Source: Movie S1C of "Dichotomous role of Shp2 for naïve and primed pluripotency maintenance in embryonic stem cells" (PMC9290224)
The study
The authors ask what Shp2, a tyrosine phosphatase and signalling adapter, does in mouse embryonic stem cells in two pluripotent states, naïve and primed. Naïve cells are normally grown with the cytokine LIF plus two inhibitors (2i) of the kinases Mek1 and Gsk3β.

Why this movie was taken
It is one of three comparing wild-type cells in LIF + 2i, LIF only, or no LIF. This one is labelled "LIF-" (LIF deprivation); the paper does not spell out whether 2i is also absent, though this is likely. The cells are OG2 mouse embryonic stem cells on gelatin-coated dishes, with no Shp2 knockdown. Green is GFP driven by an Oct4 promoter lacking its proximal enhancer, a reporter of the naïve state. Single panel, fluorescence only, one frame per hour; the printed clock runs from 0 to 58 h in the usable frames. Scale bar 250 µm.

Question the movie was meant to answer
How do GFP signal, cell shape and colony form behave over time in medium without LIF?

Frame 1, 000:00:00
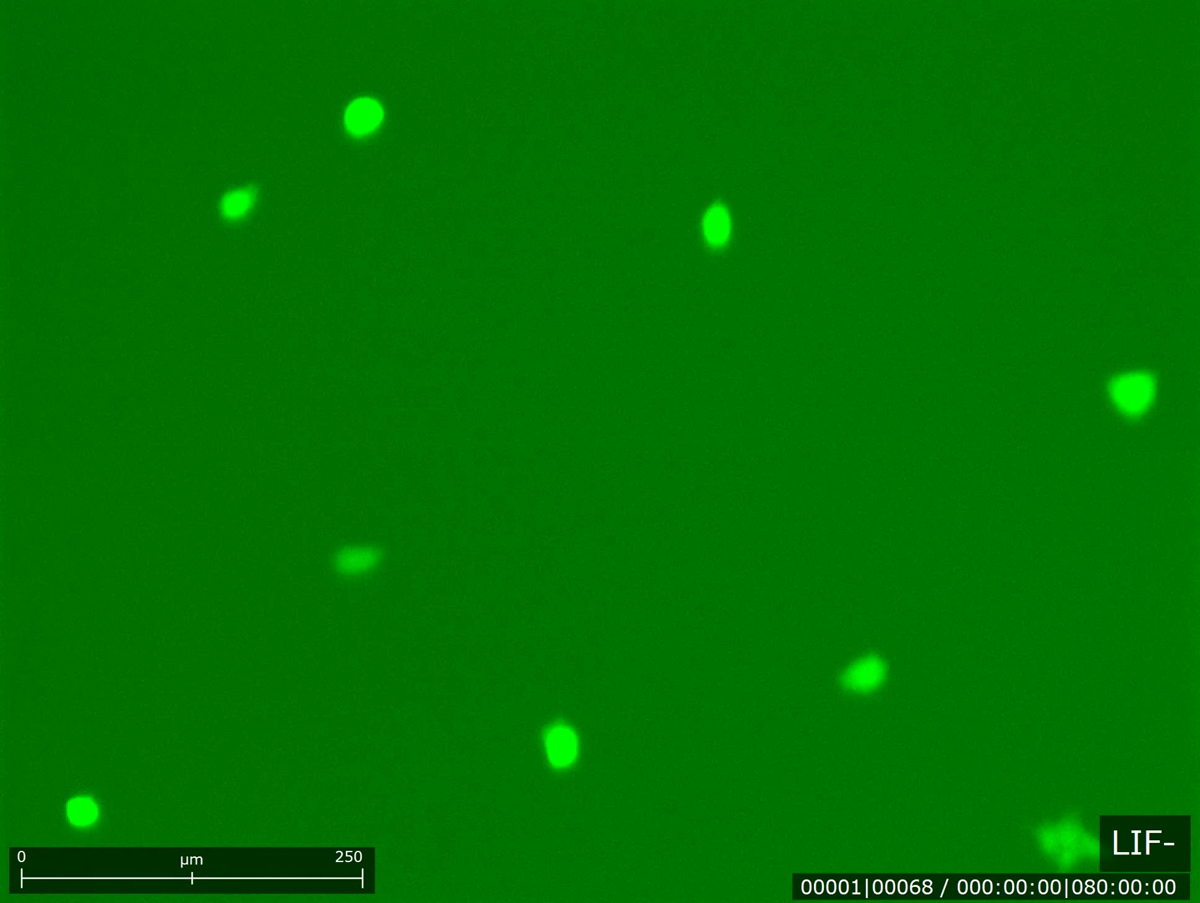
These mouse embryonic stem cells carry GFP under an Oct4 promoter that lacks its proximal enhancer, so transcription depends on the distal enhancer, the element that naïve cells favour. In naïve culture, LIF acts through gp130 and JAK to activate Stat3, which supports the pluripotency network of Oct4, Nanog, Klf4 and Esrrb. The 2i inhibitors block the Mek-Erk drive to differentiate and relieve Tcf3 repression through Gsk3β inhibition. Without LIF, and probably without 2i, Erk signalling should be less opposed, and cells are expected to leave the naïve state, flatten and loosen their colonies. The movie tests how the reporter and colony form follow that withdrawal. GFP is usually long-lived, so its loss would lag promoter shutdown and also reflect dilution by division.

At the start, the cells still carry the naïve reporter: nine well-separated GFP-positive cells or very small clusters are scattered over the gelatin, most of them compact and round to oval, about 25–35 µm across. One by the label is broader and irregular, either a spreading cell or a small group. They look recently plated, with no domed colonies yet. Brightness varies between them, perhaps from differing reporter levels, though some of the dim ones are also blurred by focus. Any GFP-negative cells would be invisible here.

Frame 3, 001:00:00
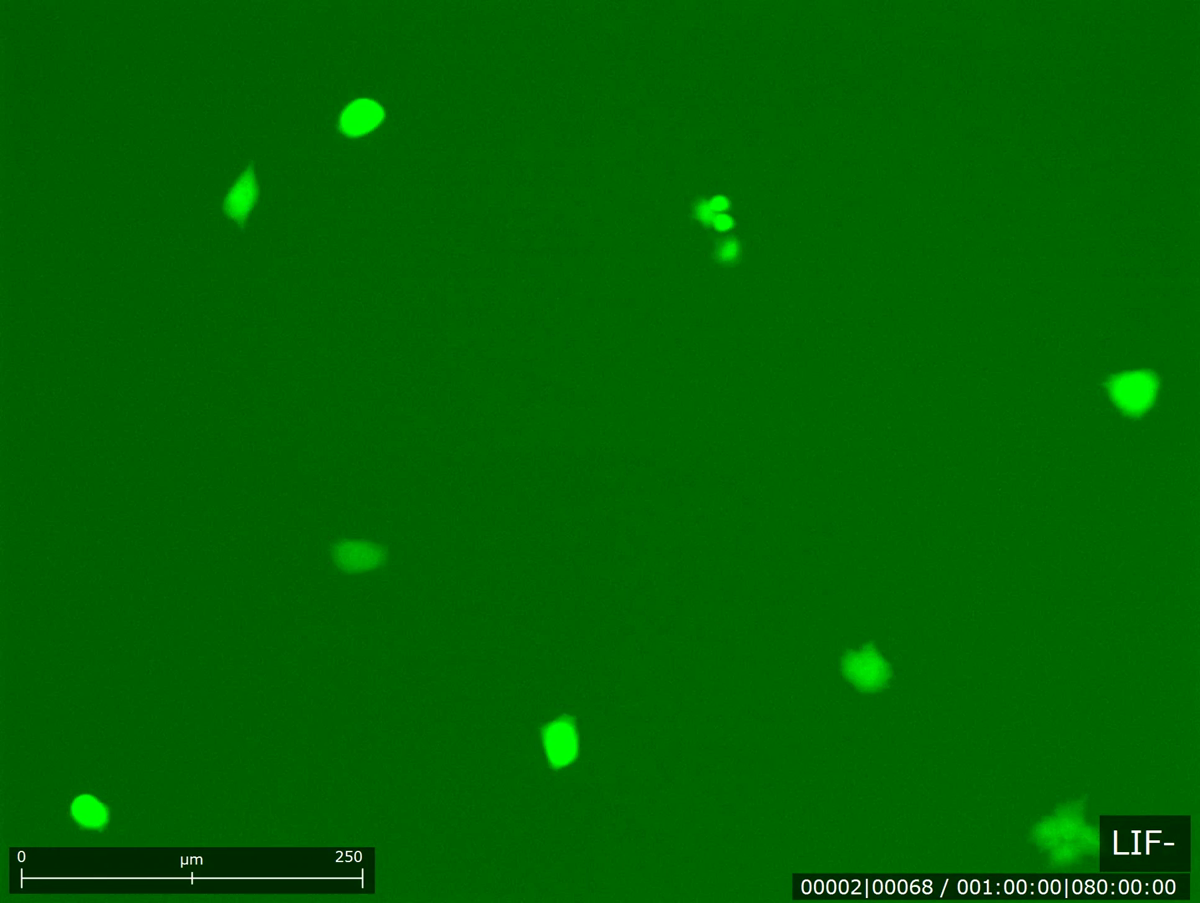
Several cells are beginning to spread on the gelatin, probably as integrins engage the substrate and actin pushes out the cell edge. The dimmer cell at upper left has stretched from a stubby oval into a spindle with pointed ends, and the one near the lower right has broadened and put out short points. This is most simply attachment after plating, too early to credit to LIF loss. All the cells keep their GFP, and slight dimming in spreading cells can come from thinning and a lower background, so it is no evidence of promoter shutdown.

The upper-central oval has come apart within the hour into two small bright spheres, each about 13 µm across, and two blurrier pieces. The pieces are smooth and of cell size, without small blebs or debris, so a tiny cluster loosening, perhaps with cells rounded in or just after mitosis, is the likeliest reading. Apoptotic fragmentation from the stress of dissociation or lost survival signalling remains possible; whether the pieces persist and spread would decide it.

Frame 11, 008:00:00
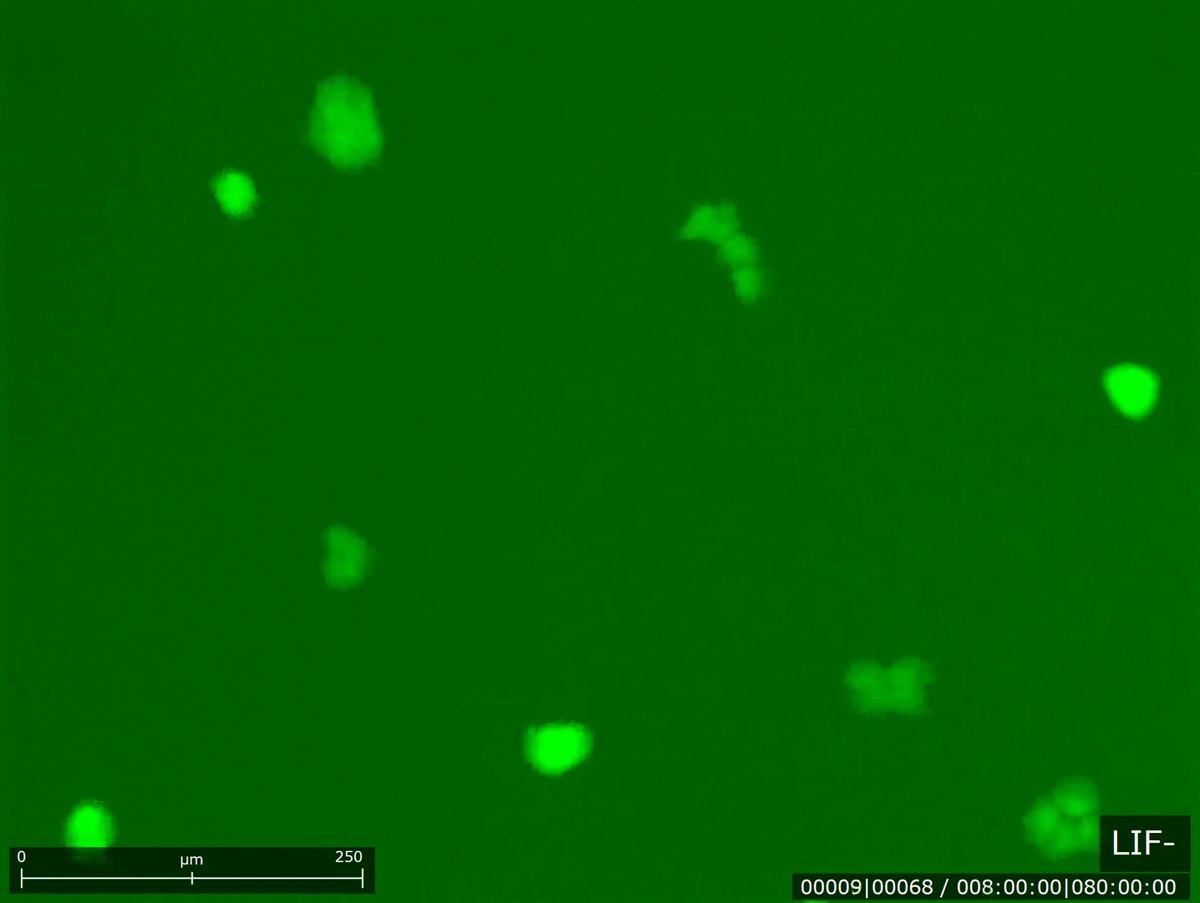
The stem cells are spreading and starting to multiply, and all nine groups still carry the naïve reporter. The upper-central pieces joined into an elongated, spread cluster by 2 h and now form a chain of about three lobes, so they were living cells, and the bright spheres were probably rounded in or just after mitosis.

Division probably also explains the lower-right cell, which had a bright rounded lobe at 3 h and is now a spread, two-lobed patch. The group left of centre did much the same, rounding into a bright, uneven doublet at 6 h and respreading by 7 h, while the lower-central group split into lobes at 4 h and re-formed one larger mound an hour later. Daughters appear to stay together, as E-cadherin adhesion would favour, so each group is probably becoming a small clone.

The top group changed fastest: a compact oval at 1 h, it was V-shaped at 3 h, then a flat patch by 4 h, now about 55 by 65 µm. Its GFP dimmed as it flattened, while still-compact groups stay bright, which fits thinning better than promoter shutdown. The upper-left spindle has rounded up again, so spreading is reversible, unless this rounding precedes division. None of this yet separates LIF loss from ordinary settling.

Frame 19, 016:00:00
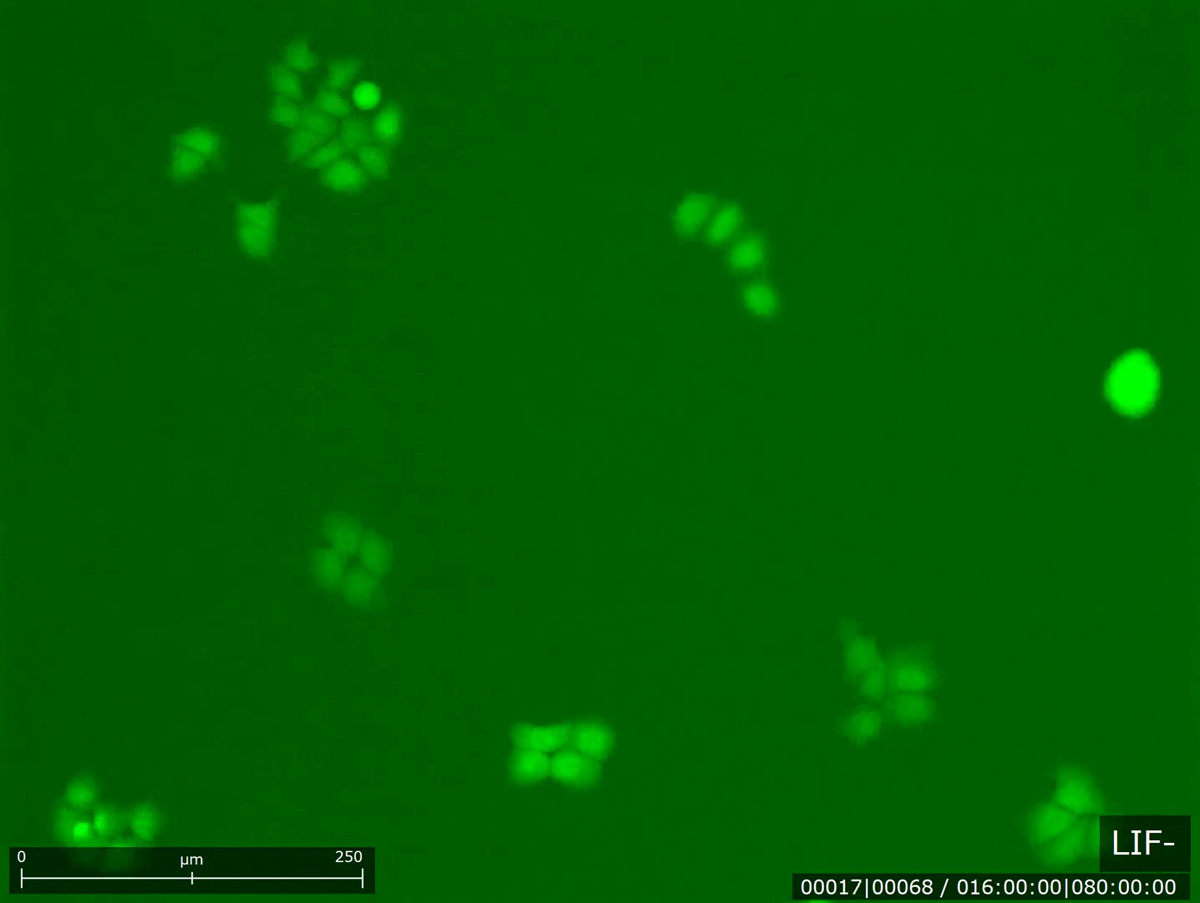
The stem cells are dividing and their colonies are opening into loose, flat sheets, while every group keeps the naïve reporter. The top group went from a smooth patch to about 15 separate cells across some 100 µm, with several small bright spheres at 15 h, one remaining at 16 h, probably mitotic cells rounding up. Stem cells usually cycle in 10–14 h, so this group probably began as several cells.

The upper-left compact cluster became four small rounded cells by 9 h, most simply two cells dividing together, and these re-spread as two pairs some 50–65 µm apart. If each pair is two sisters, as seems likely, daughters are still staying together while their parent cells have parted.

The lower-central and lower-left groups also flattened, dimming as cell borders and gaps appeared. Weaker E-cadherin cohesion and stronger substrate adhesion, as expected with rising Erk signalling, would explain this, though growth on gelatin could contribute. The right-hand group stays bright and domed, so the response is uneven. The dimming still fits thinning, perhaps with dilution by division, better than promoter shutdown.

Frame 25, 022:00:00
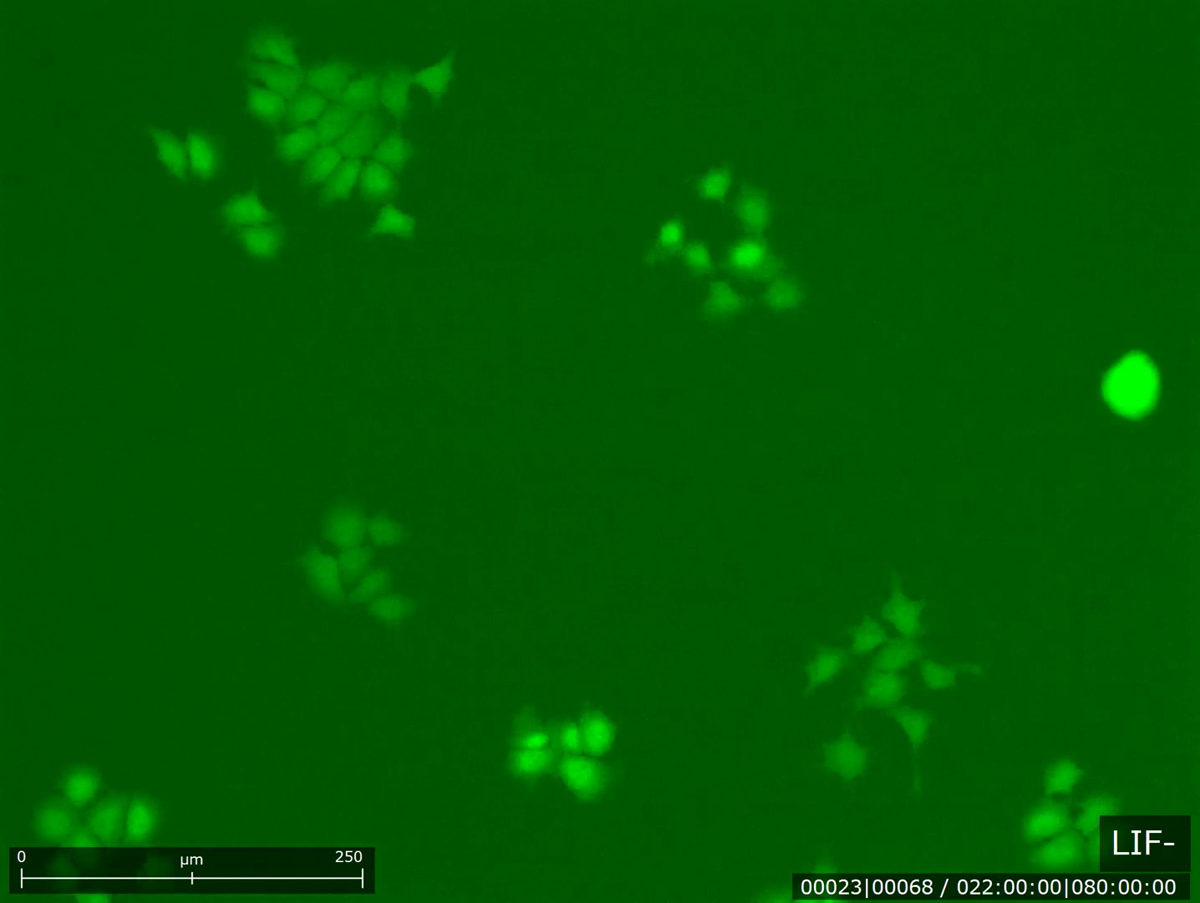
The stem cells are multiplying and beginning to behave as individual migratory cells, while every group keeps the naïve reporter. The upper-central chain of four became about seven cells in six hours: its second cell rounded at 17 h and had apparently split by 18 h, and its lowest cell rounded at 18 h and was two separated cells at 19 h. The four-cell group left of centre and the lower-right group also divided, the latter now holding eight cells, several with long, pointed protrusions.

Daughters respread apart instead of re-forming tight contacts, and two angular cells have moved out from the top colony's edge. This probably reflects weaker cadherin cohesion and more Rac-driven protrusion, consistent with leaving the naïve state. Gelatin alone is an unlikely cause: in the companion LIF + 2i movie most groups are still compact mounds at 22 h. In other work, mouse stem cells on gelatin turn from round to spread within about 24 h of losing LIF and 2i (PMC7875115).

Cells brighten on rounding and dim on respreading, supporting thickness as a major influence on GFP signal. The bright right-hand dome has barely grown, at about 40 by 50 µm; it may be compact and slow-cycling, or non-viable, and saturation hides its cell borders.

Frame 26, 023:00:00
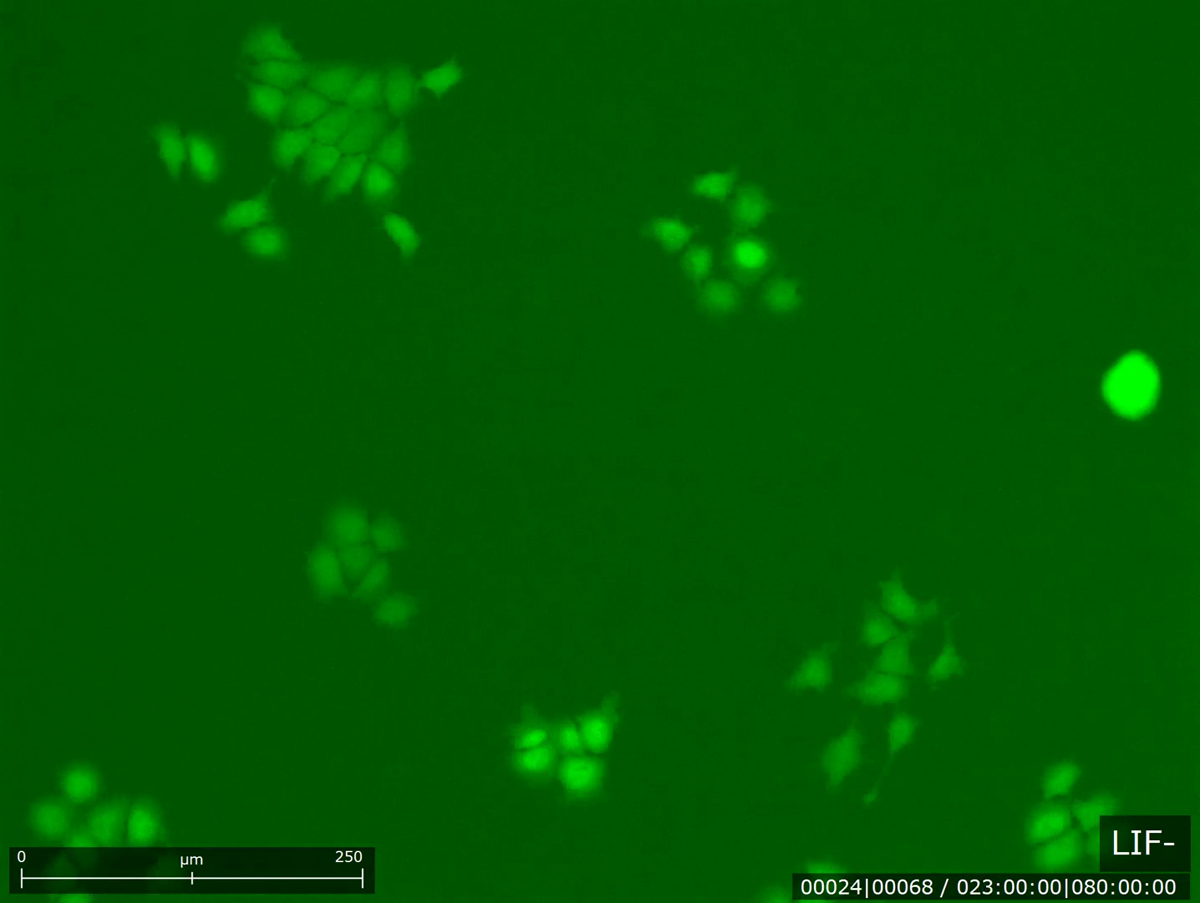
The stem cells spent this hour remodelling their shape and contacts rather than multiplying, with no clear division completed and no visible loss of the naïve reporter. The lower-right group still holds eight cells. One has drawn its body into a narrow spindle while keeping a process nearly 40 µm long, now ending in a small swelling. This may be a still-attached trailing tail or an exploratory protrusion. Its right-hand neighbour exchanged a sideways point for a long upward one, and a star-shaped cell became a spindle. Such turnover within an hour suggests actin-driven protrusion balanced by myosin contraction and adhesion release, rather than a fixed differentiated shape.

The escaped cell below the top colony also elongated and shifted about 10 µm. Yet the group left of centre drew closer, with six cells now nearly abutting. Separated cells can therefore regain contact, so cohesion appears weakened or dynamic, not lost.

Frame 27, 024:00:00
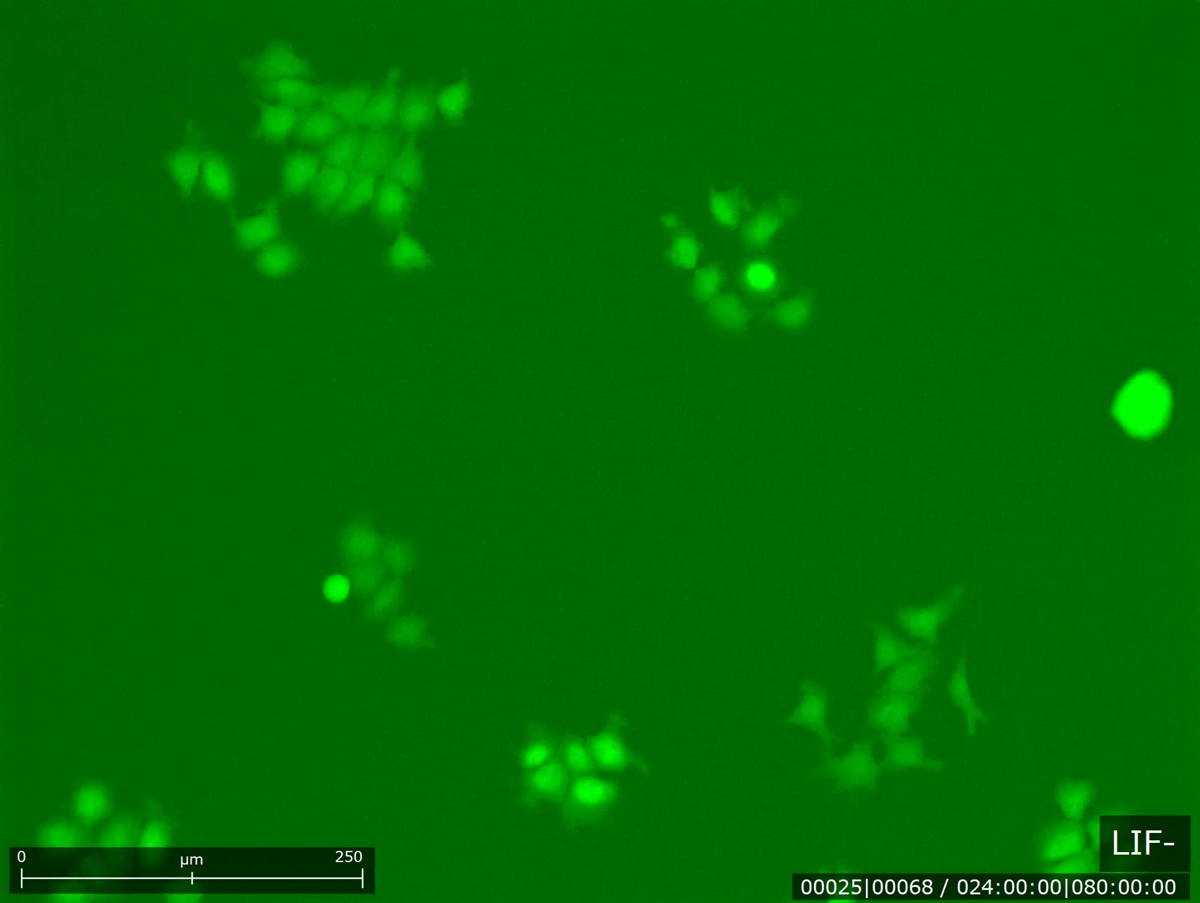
The stem cells are still cycling while keeping the naïve reporter. One cell at the left edge of the group left of centre, flat and dim an hour ago, is now a smooth, bright sphere about 20 µm across, and the already bright cell in the upper-central group has become one too. Mitotic entry is the likeliest reading: adhesions disassemble while cortical myosin and osmotic pressure round the cell. Early apoptosis is less likely without blebs or fragments, and daughters would settle it. The sudden brightening fits concentrated GFP, not a burst of promoter activity.

In the lower-right group, the long process with its swollen tip is gone and its cell has respread, while the spindle beside it is broad and many-pointed again. The top cell has sent out a new process about 35 µm long. Shapes are therefore still interchangeable, not fixed by differentiation. All groups shifted together by stage drift, and relative to the top colony its escaped cells barely moved.

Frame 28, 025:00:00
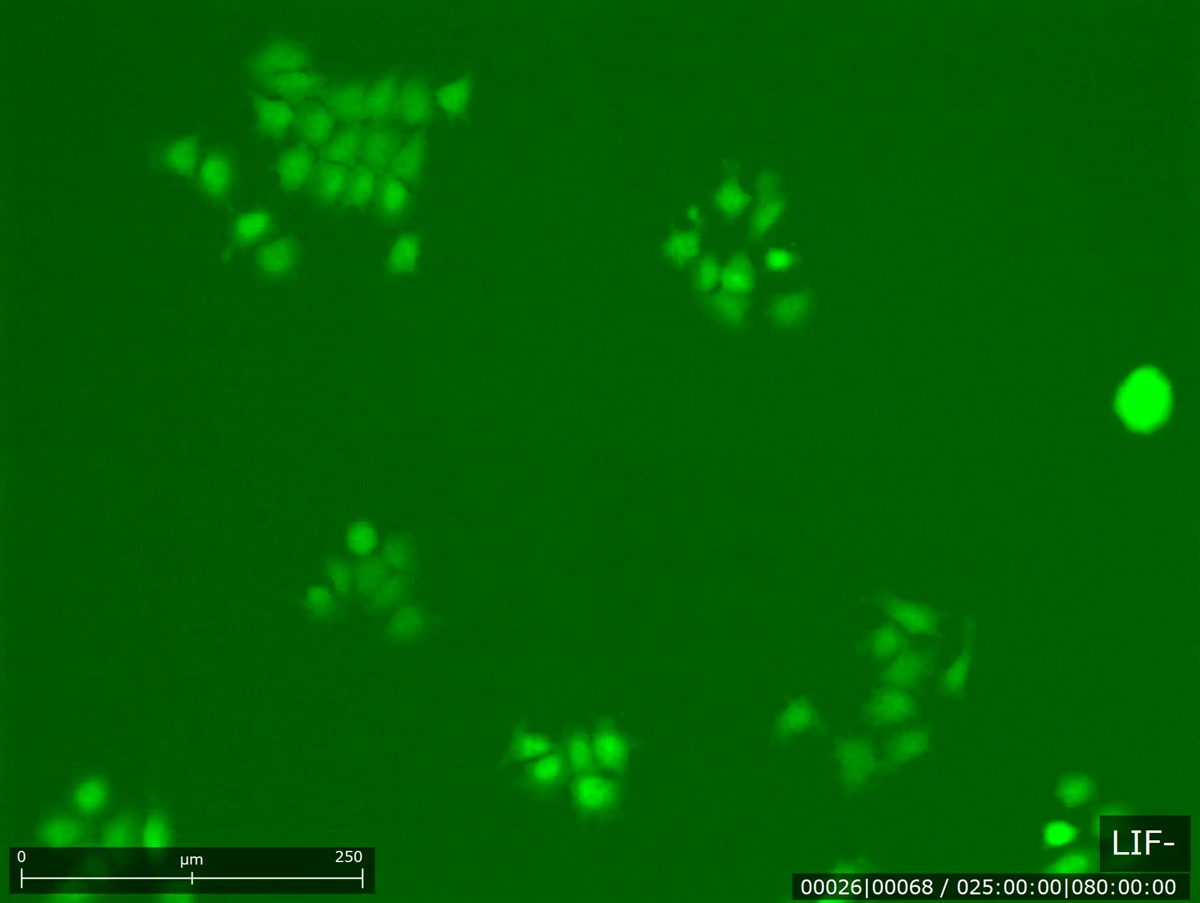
Both rounded stem cells flagged last hour have apparently divided, which supports mitosis over apoptosis and shows that cells still cycle a day into LIF withdrawal. In the group left of centre, the edge sphere is replaced by two smaller cells about 25 µm apart, raising the count from six to seven. The upper-central sphere has likewise given way to two cells about 35 µm apart. One has respread beside its neighbour while the other stays compact and bright, probably because it is slower to rebuild adhesions.

The daughters dim as they flatten, so the brightness at rounding was temporary, as cell thickness predicts. The uppermost cell left of centre has now become a smooth sphere about 22 µm across, probably the next to enter mitosis.

In the lower-right group, the top cell has withdrawn its long process, and the right-hand spindle now extends one upward from a lower body, so polarity is still being reset hourly. Every group retains the naïve reporter.

